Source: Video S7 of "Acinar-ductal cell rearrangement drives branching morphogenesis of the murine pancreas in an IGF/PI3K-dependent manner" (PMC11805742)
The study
The authors culture pancreatic buds from E12.5 mouse embryos and film ductal cells to ask how the branched epithelium is shaped, and what PI3K signalling does in it.

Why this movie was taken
To follow individual ductal cells when PI3K signalling is altered. Explants are Krt19-CreERT; R26mTmG, cultured 48 h with 4-hydroxytamoxifen so that a scattered subset of ductal cells carries membrane GFP (green); unrecombined cells carry membrane Tomato (red). Conditions are vehicle (DMSO), LY294002 (PI3K inhibitor) and BpV(pic) (used as PI3K agonist). They seem to be shown one after another with title cards; the first card reads DMSO, the order of the others is unsure. Confocal z-stacks (4 to 6 slices, 8 µm apart) every 10 min; explants were recorded for about 12 h, and tracks cover t = 4 h to 8 h. Lines are manually edited cell tracks, coloured by displacement from start, cyan (0) to magenta (40 µm). Scale bar 20 µm in the last frame.

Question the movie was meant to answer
Does altering PI3K activity affect the movement of ductal cells, and if so how?

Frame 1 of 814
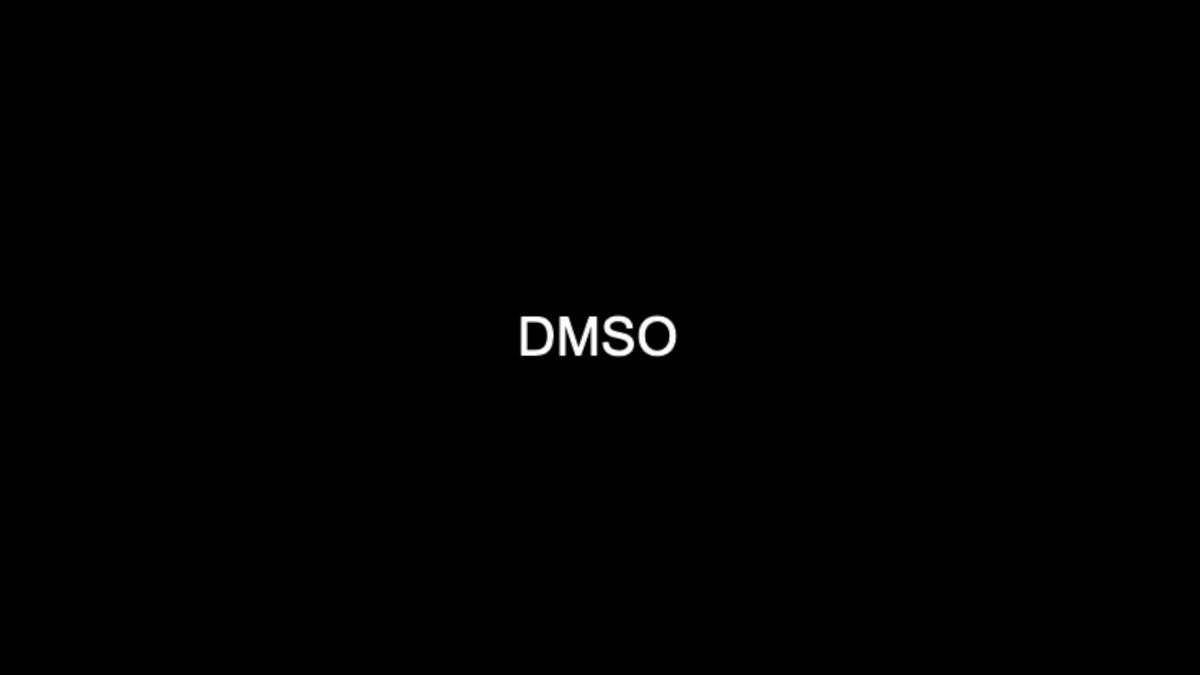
The developing mouse pancreas is a branching epithelium. At about the stage of these explants (E12.5 buds plus two days in culture), other work shows a plexus of interconnected ducts remodelling into an ordered tree, with acinar progenitors at the tips and bipotent ductal/endocrine progenitors in the trunks, surrounded by mesenchyme and matrix. Ductal cells are polarised and joined by E-cadherin junctions, so a cell can move only by exchanging neighbours, or by being carried along as the whole duct bends, grows or is pulled.

PI3K makes PIP3 at the plasma membrane, which recruits Akt and activators of Rac. In many cells this drives protrusion and motility as well as growth and survival, so altered signalling could change how far ductal cells travel, how straight they go, or both. LY294002 lowers PIP3 production but also hits mTOR and other kinases; BpV(pic) inhibits PTEN, which should let PIP3 build up, but it blocks other phosphatases too. Krt19-driven mosaic labelling makes single membrane-GFP cells traceable among Tomato-bearing neighbours.

No tissue is visible yet: the card announces only DMSO, the vehicle control. The coming sequence should show baseline ductal movement with PI3K signalling undisturbed, against which both drugs must be judged.

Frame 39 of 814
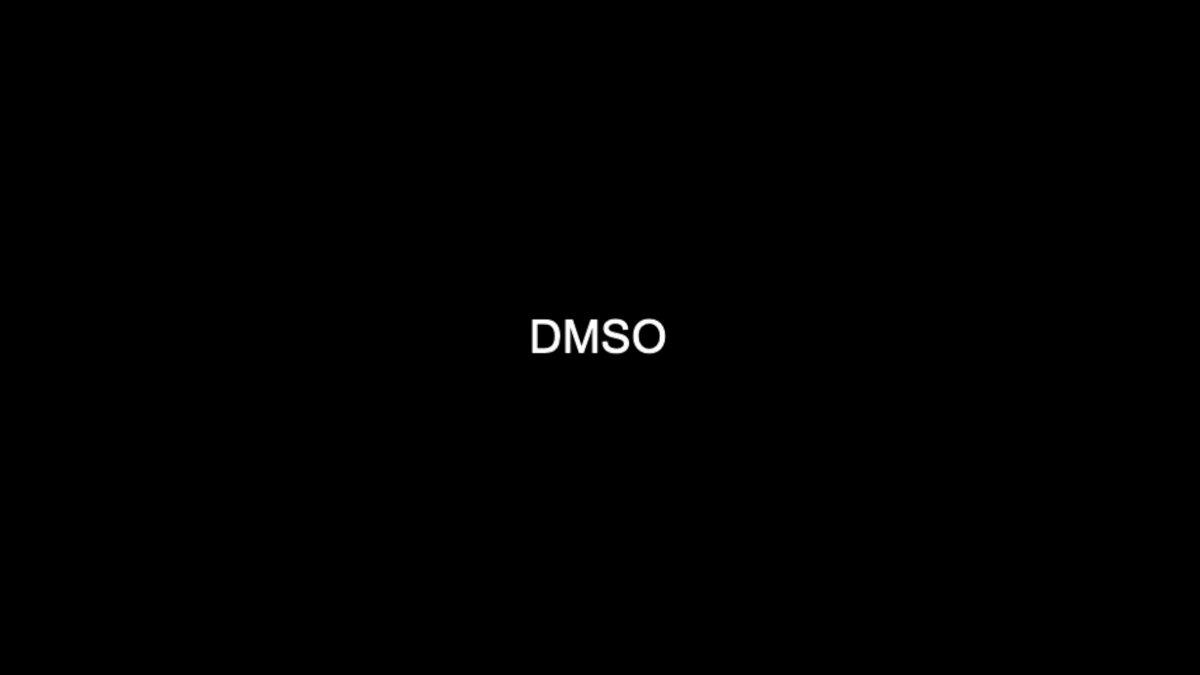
No ductal cells have appeared yet: the DMSO title card is still up, so this interval says nothing about the tissue, and no experimental time has passed in the explant.

When the control cells do appear, the useful test will be whether neighbouring membrane-GFP cells move together or apart. Cells sharing one direction and speed would suggest that the duct, or the whole explant, is carrying them; cells that slide past one another or reverse independently would point to neighbour exchange within the epithelium. Displacement from the start cannot separate these on its own, and it also hides back-and-forth motion, since a cell that wanders widely and returns scores low. Path shape will therefore matter as much as distance when the PI3K-altered explants are compared with this baseline.

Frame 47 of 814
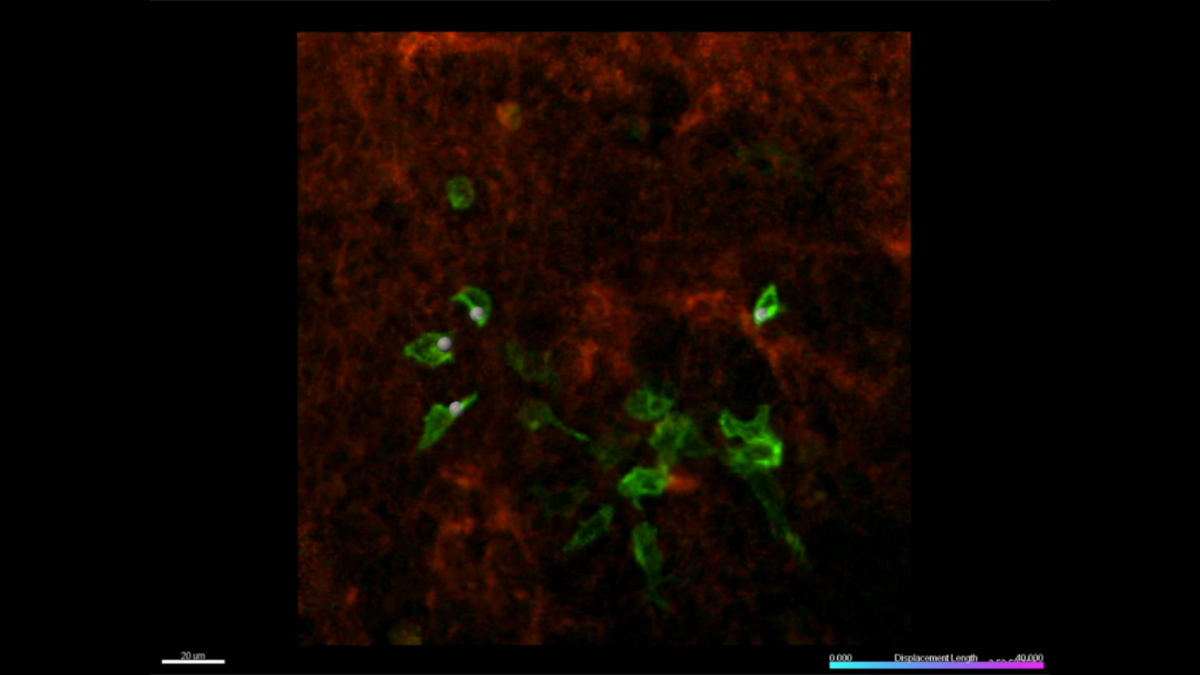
The control ductal cells are now visible, before any movement can be judged. Recombination has labelled roughly a dozen cells with membrane GFP, some isolated and others in a loose group, amid Tomato-bearing tissue. The grouped cells could be recent sisters or neighbours that recombined independently.

Their shapes are varied: many are wedge- or spindle-like, about 15 µm long, and one has a rounded body drawn out into a thin process. In an epithelium, such tapering may reflect cells squeezed between unlabelled neighbours while keeping a narrow apical or basal attachment, or cells caught changing position. A still image cannot separate these, and a thin optical stack may cut off part of a cell. The small round cell could be rounding for mitosis or simply seen end-on.

Four cells carry tracking spots but no path yet. Three lie close together and the fourth lies across the field, so comparing them can test local carriage against independent movement.

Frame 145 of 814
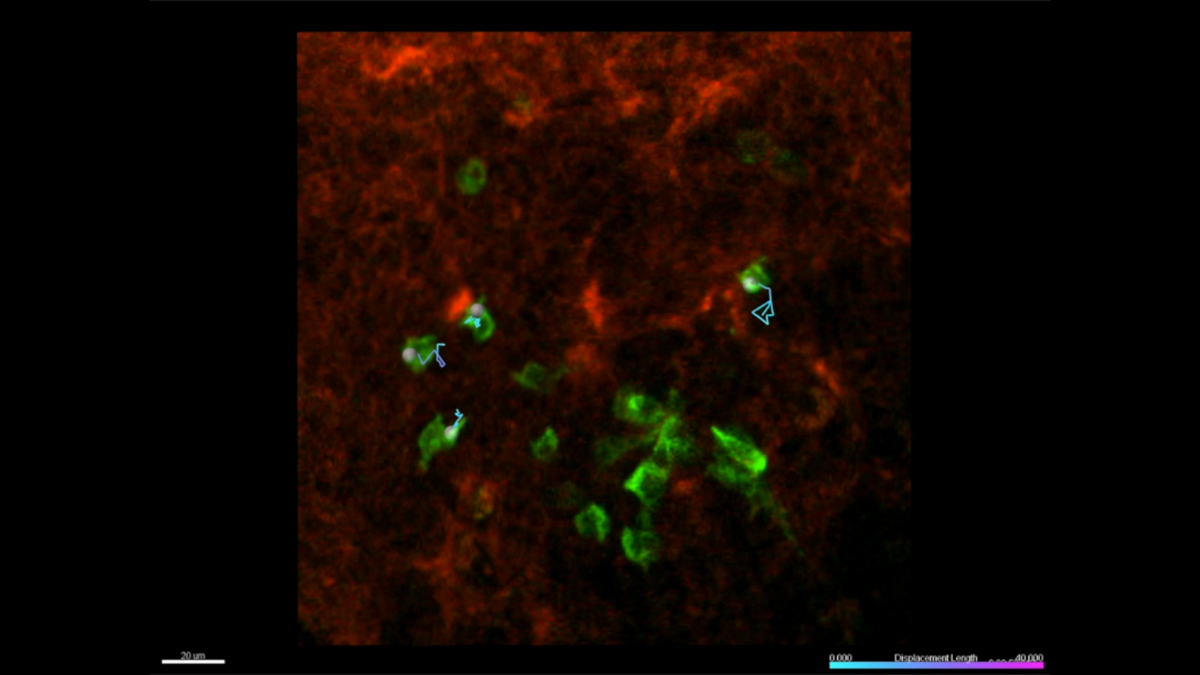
The control ductal cells move continually but cover little ground, changing shape as they shift among their neighbours. The lone tracked cell loops back on itself before ending about 10 µm from its start, while the three cells of the other cluster shift only a few micrometres. For these, body and spot disagree: the spot jumps between cell edges, so the roughly 12 µm path of one cell overstates its travel. Directions also differ across the field, which argues against drift of the whole explant, although local duct bending could contribute.

The untracked cells remodel visibly. The cell with the thin process withdraws it and becomes compact; another extends a process and then loses it; two lower cells meet in a column and part again. This fits transient actomyosin- and Rac-driven remodelling with neighbour exchange, but unlabelled contacts are unresolved and focal shifts could mimic some of it. The small round cell stays round without dividing, making mitosis less likely.

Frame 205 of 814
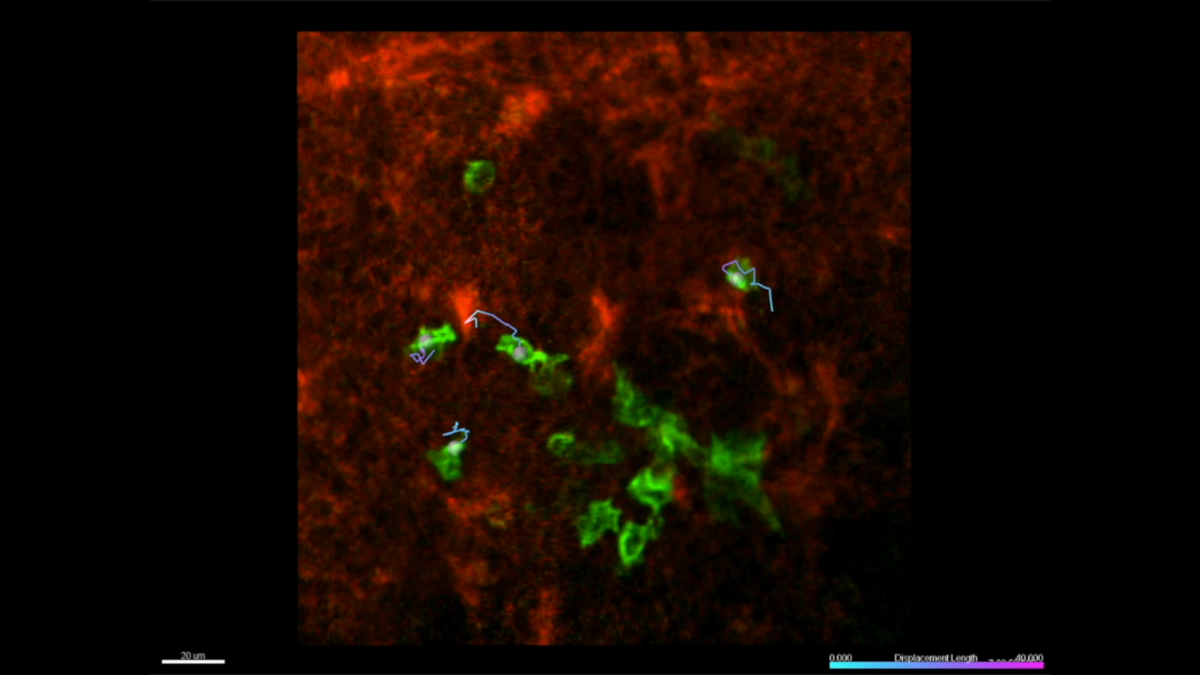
Control ductal cells can travel a good distance, and they do so individually, so the earlier impression that they cover little ground needs amending. One of the three clustered tracked cells leaves the bright Tomato-bearing structure beside it and moves about 20 µm, in roughly 80 min if each step is one 10-min interval. It covers half of that in the first two steps, then slows, narrows and sends a process to a dim GFP neighbour, meeting it by the end. The Tomato structure stays put and its nearest tracked neighbour turns back toward its start, while the third cell's body creeps about 6-7 µm on a course of its own, so the gaps around the mover widen. Bulk duct carriage cannot easily explain this; neighbour exchange, probably with Rac-driven protrusion and junction remodelling, fits better.

The lone tracked cell advances another 10 µm or so, stretching as it goes, then doubles back by about half. Its earlier loop has vanished from the overlay, which evidently shows only recent steps, so drawn paths understate total travel. In the untracked group, the upper cells form an elongated chain, while the round cell still has not divided.

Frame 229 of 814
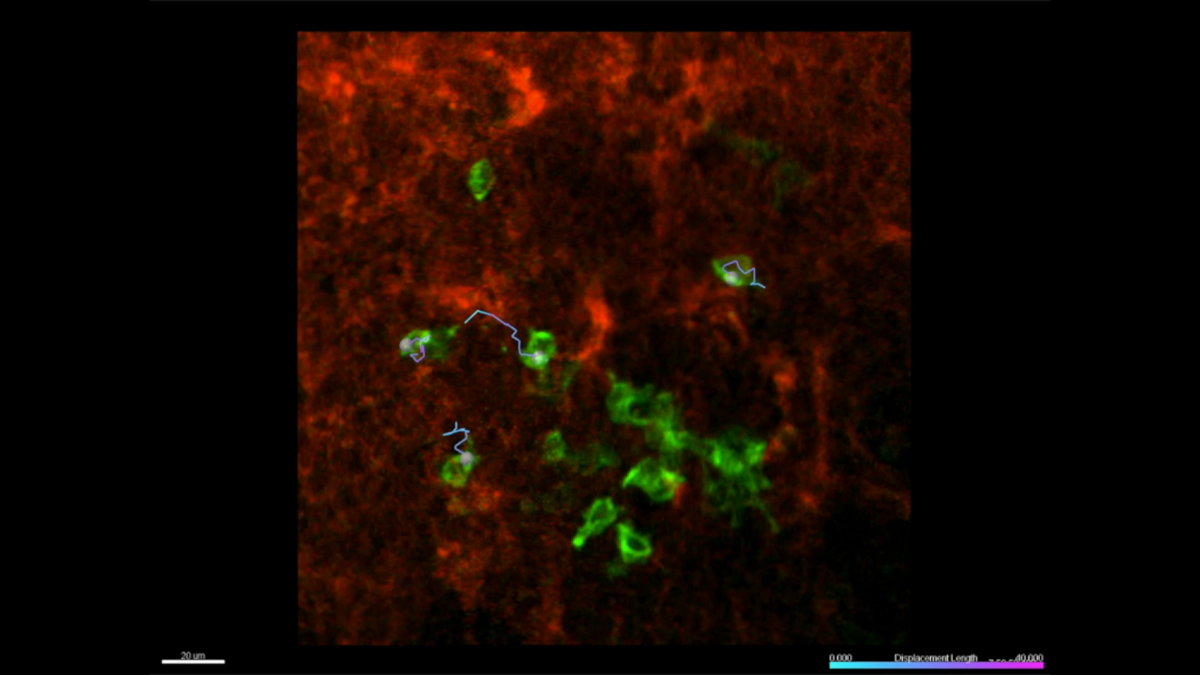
The travelling control cell is slowing down, and it completes its advance by bringing its rear forward. It first stretches into a spindle while its tracking spot jumps about 7 µm toward the front. The spot then stalls as the trailing process shortens and the body becomes compact, about 25 µm from the start of the drawn path. This order suggests protrusion followed by actomyosin contraction at the rear, though the spot's jump partly reflects where it was placed on the cell. The dim neighbour remains beside it, so contact may have helped stop it, but junctions are not resolved.

The other control cells do not follow. The nearest tracked neighbour becomes compact, then extends a process toward the vacated side while its spot shifts the opposite way; the lower tracked cell moves a few micrometres further on its own course, and the lone one stalls. Among untracked cells, one draws out a long process and shortens it again, and the round cell becomes oval without dividing. Baseline movement therefore looks intermittent and uncoordinated between cells. The Tomato structure by the mover's origin has become diffuse, so it is a weaker fixed reference than I suggested earlier.

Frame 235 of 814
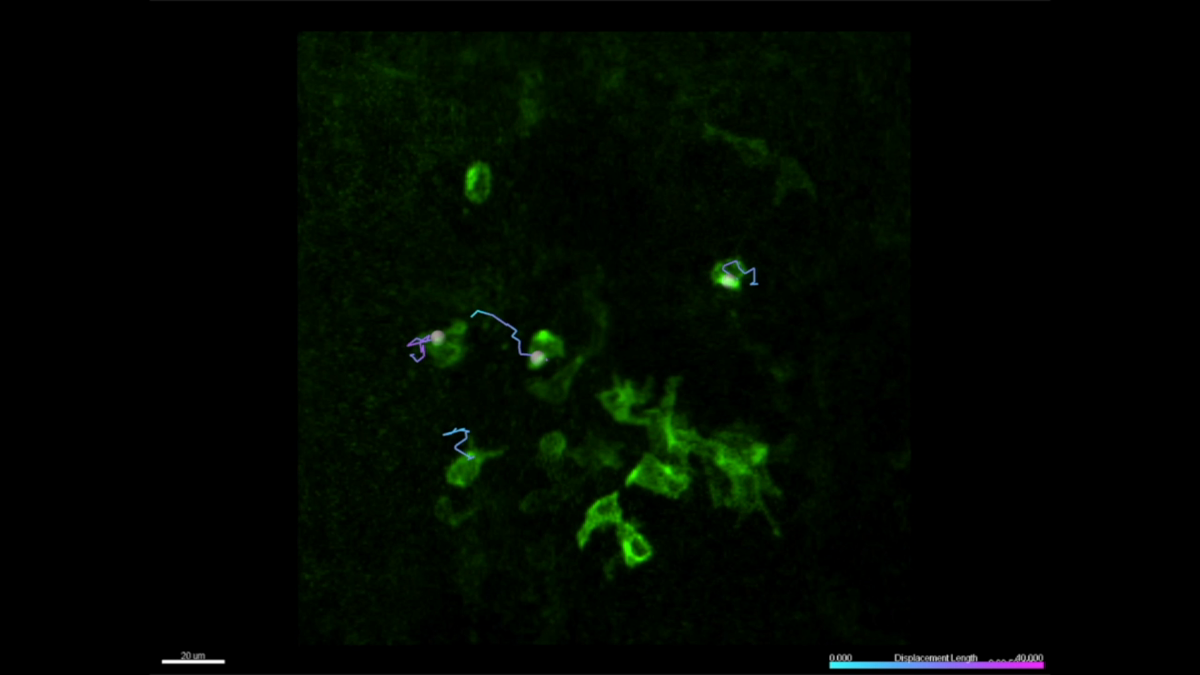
The control cells keep reshaping, though probably only about one 10-min step has passed. The traveller has stayed put and is compact, so its run still looks like a burst followed by a pause. Its dim neighbour now shows as a separate cell with a tapered process pointing away from it; the dark gap between them weakens my suggestion that contact stopped the traveller.

The nearest tracked neighbour withdraws its far end and gathers its body toward the vacated side. Its spot swings back about 10 µm, so the opposite shift I described was mostly marker placement on an elongated cell. The lower tracked cell extends a thin process without advancing much, and the lone cell rounds up in place. Protrusion and contraction thus often fail to yield net travel, a baseline that altered PI3K signalling could change.

The Tomato channel is no longer displayed, which does not mean that unlabelled cells have gone. Faint spindle-shaped GFP cells stand out better without it.

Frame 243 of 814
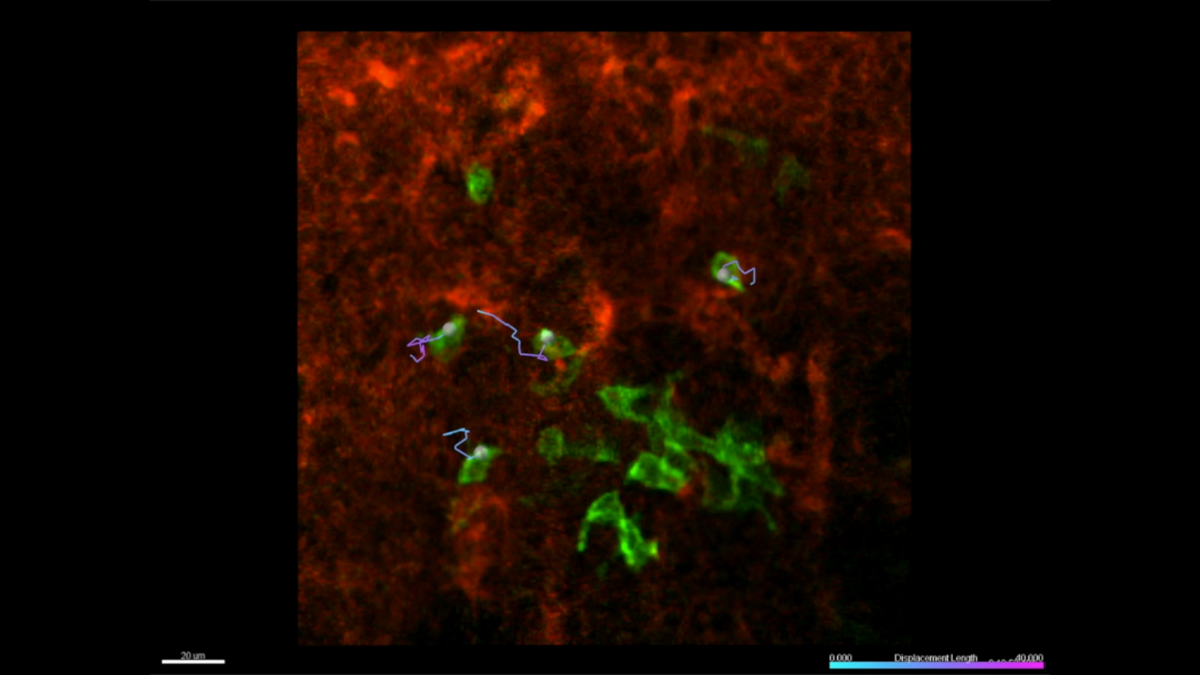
The control ductal cells are still remodelling in place, with the lower tracked cell now turning a protrusion into a small advance. Its thin process shortens while its body shifts about 3-4 µm the same way, as expected if the process gripped and actomyosin drew the body up. This amends my reading that its protrusion had achieved little.

The nearest tracked neighbour narrows into a slanted wedge and moves a few micrometres further toward the vacated side. The traveller's spot jumps about 7 µm sideways, across the cell from one edge to the other and no nearer to where it started, but its body has barely moved, so this is mostly relabelling. The cell has drawn out a short process, so its pause is not quiescence. The lone cell becomes wedge-shaped without travelling.

With Tomato shown again, signal lies between the traveller and its dim neighbour, so the dark gap probably contains an unlabelled cell rather than empty space. Probably only one 10-min step has passed.

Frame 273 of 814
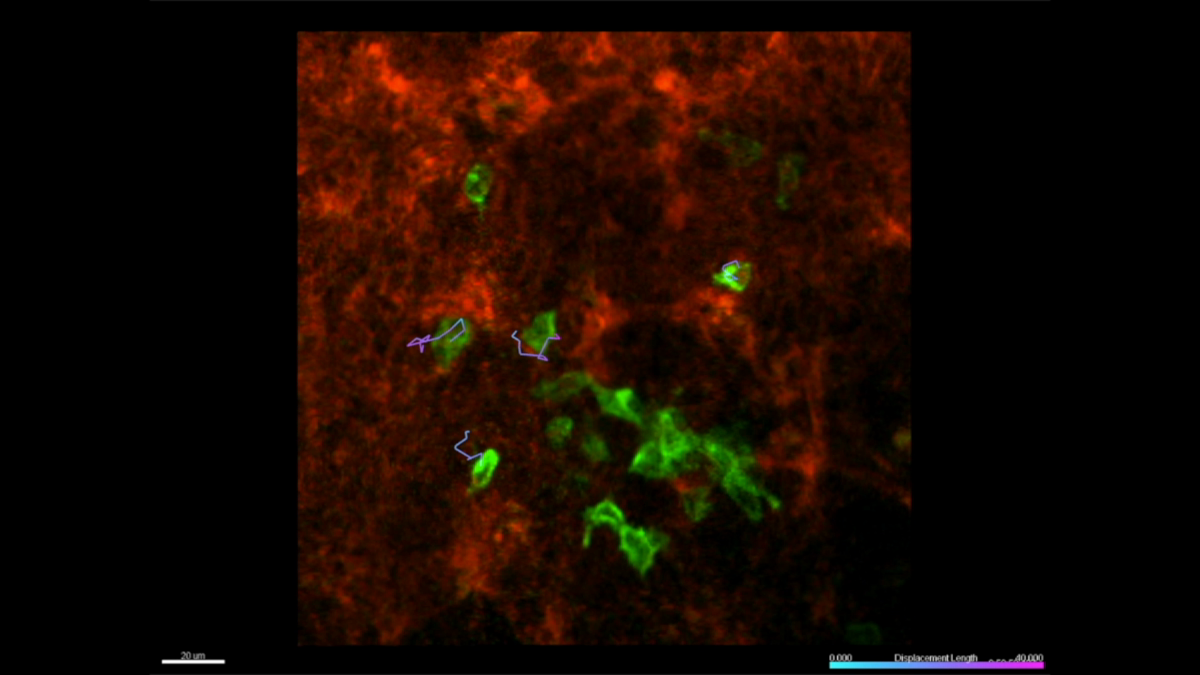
The control ductal cells keep exchanging contacts without making another long run, over what are probably three 10-min steps. The dim neighbour draws away from the traveller and stretches toward the untracked chain, until its end lies against the uppermost chain cell, though focal change could exaggerate this and the junction itself is unresolved. The traveller does not resume its run once it is gone, further weakening the idea that contact had stopped it. It stretches upright, then broadens, shifting only about 5 µm back from its furthest advance.

The nearest tracked neighbour widens in place while its spot slides from one end to the other, so little of that last step is travel. The lower tracked cell gains about 3 µm and rounds into a compact oval, and the lone cell wavers within a similar distance. Such brief, reversing shape changes suggest actomyosin activity with little sustained polarity. The round cell puts out a short process but still has not divided. The spots have now disappeared, probably because tracking ended.

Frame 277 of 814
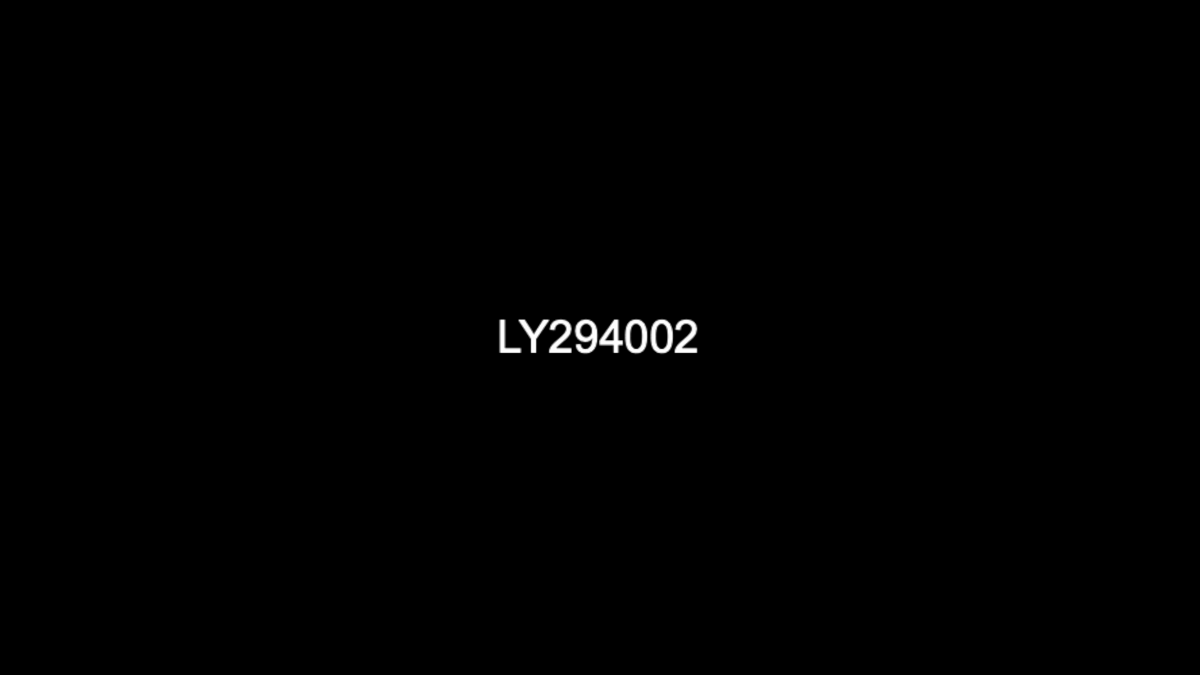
The control cells have left the screen and LY294002 is announced, so nothing happened in the tissue over this interval. The next cells will belong to a different explant, with PI3K inhibited.

The control baseline is four tracked cells, and most of them ended well away from where they began. One made a single run of about 25 µm and then paused. The lower one crept step by step until its body lay nearly 20 µm from its start, and the lone one ended about 15 µm away; only the traveller's nearest neighbour netted less than 10 µm, despite constant reshaping. They went in different directions while the surrounding tissue drifted only 1-2 µm, so this is mostly movement of cells through the epithelium. If PIP3 mainly sustains a protrusive front through Rac, inhibited cells should keep changing shape, since actomyosin contractility does not depend on PI3K alone, but should rarely convert this into travel. If PI3K instead supports cortical activity more broadly, the shape changes themselves should also fade. If it normally stabilises junctions or cell polarity, the cells could move further than controls. Blebbing or fragmentation would point to lost Akt survival signalling or toxicity. With so few cells and one explant, only a clear difference would mean much.

